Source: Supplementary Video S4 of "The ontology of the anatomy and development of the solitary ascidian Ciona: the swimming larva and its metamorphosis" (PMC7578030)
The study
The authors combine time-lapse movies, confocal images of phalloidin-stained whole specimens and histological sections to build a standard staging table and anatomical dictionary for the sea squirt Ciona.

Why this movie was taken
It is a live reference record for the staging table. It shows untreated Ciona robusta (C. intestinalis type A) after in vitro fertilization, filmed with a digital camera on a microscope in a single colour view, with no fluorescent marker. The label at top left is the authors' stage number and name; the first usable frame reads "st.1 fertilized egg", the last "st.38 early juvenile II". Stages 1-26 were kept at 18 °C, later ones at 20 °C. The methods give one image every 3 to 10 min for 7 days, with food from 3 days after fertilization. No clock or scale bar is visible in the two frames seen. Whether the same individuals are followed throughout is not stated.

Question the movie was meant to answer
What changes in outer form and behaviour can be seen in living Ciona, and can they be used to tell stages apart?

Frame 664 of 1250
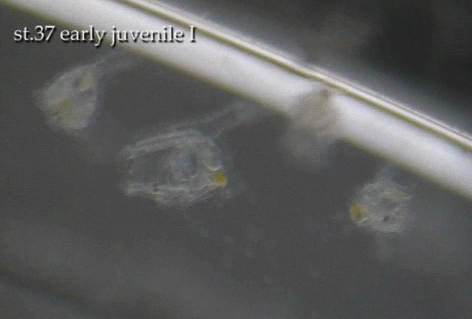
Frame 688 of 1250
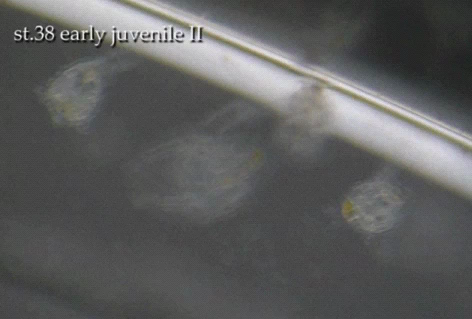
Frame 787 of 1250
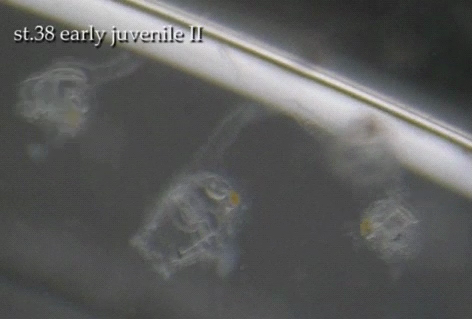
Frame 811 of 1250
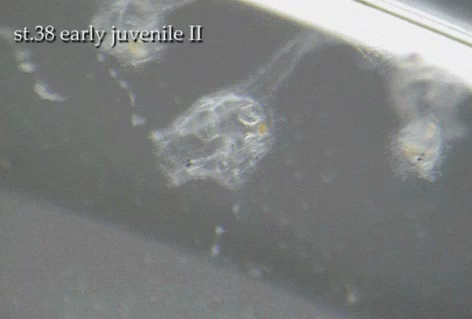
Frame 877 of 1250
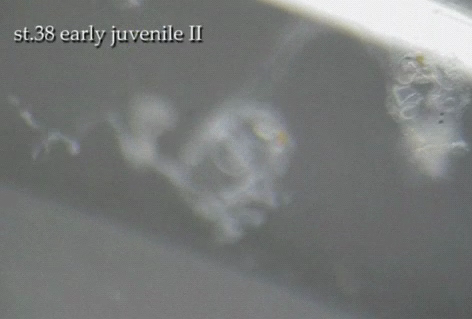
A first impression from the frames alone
Pale mucus-like strings leave the juveniles long before pigmented food is seen in any gut. Seen: pale masses and beaded strings gather at the atrial shoulder and beside the left juvenile (clear at 714, 749, 785, 811-856), while the stomach loop is clear. Pigment enters the gut only from about 1048, and later egesta are dense and pigmented. Established: the endostyle secretes a mucus net, and faeces leave in a membrane-wrapped cord. Inference: the net, gut transport and packaging may already run on little or no algal food, so the early strings could be empty mucus, bacteria or larval cell debris. That would put a gut 'dry run' before visible feeding. An unpigmented food, or a food batch added late, would explain it more simply.

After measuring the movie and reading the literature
Young sea squirts shed pale, early droppings
In one movie, pale beads and blobs, most likely first droppings, appear beside three newly formed sea squirts before coloured algae show in their guts, which fits a published report that mucus pellets leave the gut before feeding begins.

Two tests this claim needs cannot be run: no stain shows what the strings are made of, and no feeding log shows whether the animals had eaten. What follows is one movie with three juveniles in view.

A sea squirt that has just finished metamorphosis has a mouth, a mucus-making endostyle and a gut opening into the atrial chamber. The first reader saw pale strings around such juveniles before coloured food was visible, and proposed a gut 'dry run'.

The pale material is real and lies beside 3 of 3 juveniles, though only faintly at the right one. At the central animal, at least three episodes of large pale blobs appear at or below the presumed atrial opening (712, 748-769, 781-808). A bead line then grows below it from 25 px to 407 px, and a second line hangs from the left animal. The strings lack colour: red-minus-blue excess is -6 to +1, against about +46 in later pigmented egesta. The onset is not sharp: a small pale particle is already seen at 601-607.

Two corrections are needed. The movie is spliced out of order: 664 runs into 688, 685 into 811, and the pigmented clip at 955-967 belongs with 1147-1159. After re-sorting, pale material still precedes the pigment pulse at 1048, but frame numbers are not a clock. And the largest string at the central mouth is arriving, not leaving: it comes from outside the view at upper left and piles up at the oral rim. That the inhalant current pulls it is inference.

For the bead lines, the likeliest identity is faecal pellets, mostly gut mucus in its envelope. The larger blobs are less certain; some could be mucus rejected by the mouth, since a blob sits at the oral rim at 700-706 and 724. Emptiness cannot be claimed. The authors say that filtering and feeding begin at stage 36 and food was given after three days, about when stage 38 begins. My speck count leans weakly towards fine particles in the water, under changed light and focus.

The source paper mentions faecal pellets leaving by the anus. None of its six main figures shows the strings. The idea is already in print: PMC4757023 reports mucus pellets formed and purged before feeding, and chitin in germ-free juveniles; PMC6109156 describes Ciona faeces as mucus in a transparent membrane. What is left is a live illustration in two animals, and a warning that Video S4 is not chronological.

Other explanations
The first two are about contents and overlap with the best explanation.
1) Faeces from uncoloured or sparse food (bacteria, detritus, thin algae): about 55%. For: feeding is possible from stage 36, and the nominal feeding time is near the stage 38 label. Against: no pigment before the pulse at 1048. Speck counts in open water (0.8-1.3 per frame before; 1.7-2.6 within; 0.1-0.8 after) lean weakly towards particles in the water, but light and focus changed and a string crosses the patch from 895.
2) Wholly empty gut mucus, the 'dry run': about 30%. For: published pre-feeding pellets. Against: feeding time unknown, and the speck count above.
3) Pseudofaeces or rejected mucus net: about 10% for the beads, about 25% for the 712-808 blobs. For: a pale blob sits at the oral rim at 700-706 and 724, with pieces below at 727. Against: the 712 and 748 blobs appear at the other, atrial side.
4) Shed tunic, cells or drifting debris: about 10% for beads, about 20% for blobs. For: loose tunic cells in Figs 4 and 5; specks before the window. Against: bead-by-bead lines.
5) Editing artefact: real for clip order, but it does not make the strings, and pale-then-pigmented survives re-sorting.

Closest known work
Nearest: PMC4757023 (passages opened): in Ciona intestinalis juveniles chitin-rich mucus forms 'pellet-like structures even before the onset of feeding'; Fig. 5c legend: pellets 'are purged into environment before feeding'. Same: early packaging and release not tied to diet. Differs: stained whole mounts; no live film. Left as new here: only a live view of bead-by-bead release, with contents and feeding state unknown.
PMC7947342 (passages opened): review repeating this, and suggesting pellets help establish the gut lumen.
PMC6109156 (passages opened): Ciona type A faeces are mucus in a transparent chitin membrane; starved hagfish excrete empty tubes. Differs: not first defecation in juveniles.
PMC4008424 (passages opened): VCBP genes expressed in the gut before feeding (stage 4), feeding from stage 5; no pellets in the passages read.

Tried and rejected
Timing in hours: not attempted (3-10 min intervals, disordered clips, no clock). Speck counts to detect unannounced feeding: inconclusive, leaning weakly towards particles in the window. Exact duplicate frames: none. Control before the window, 586-664: no bead line or large blob at the central animal, but a small pale particle at 601-607 and faint specks; this corrects my first statement that earlier frames had only stationary specks. Right juvenile as an extra case: faint blobs only, source unresolved. Two searches for empty or starved ascidian faeces gave nothing closer. Swallowing of the captured string was not resolved before defocus at 868-877.

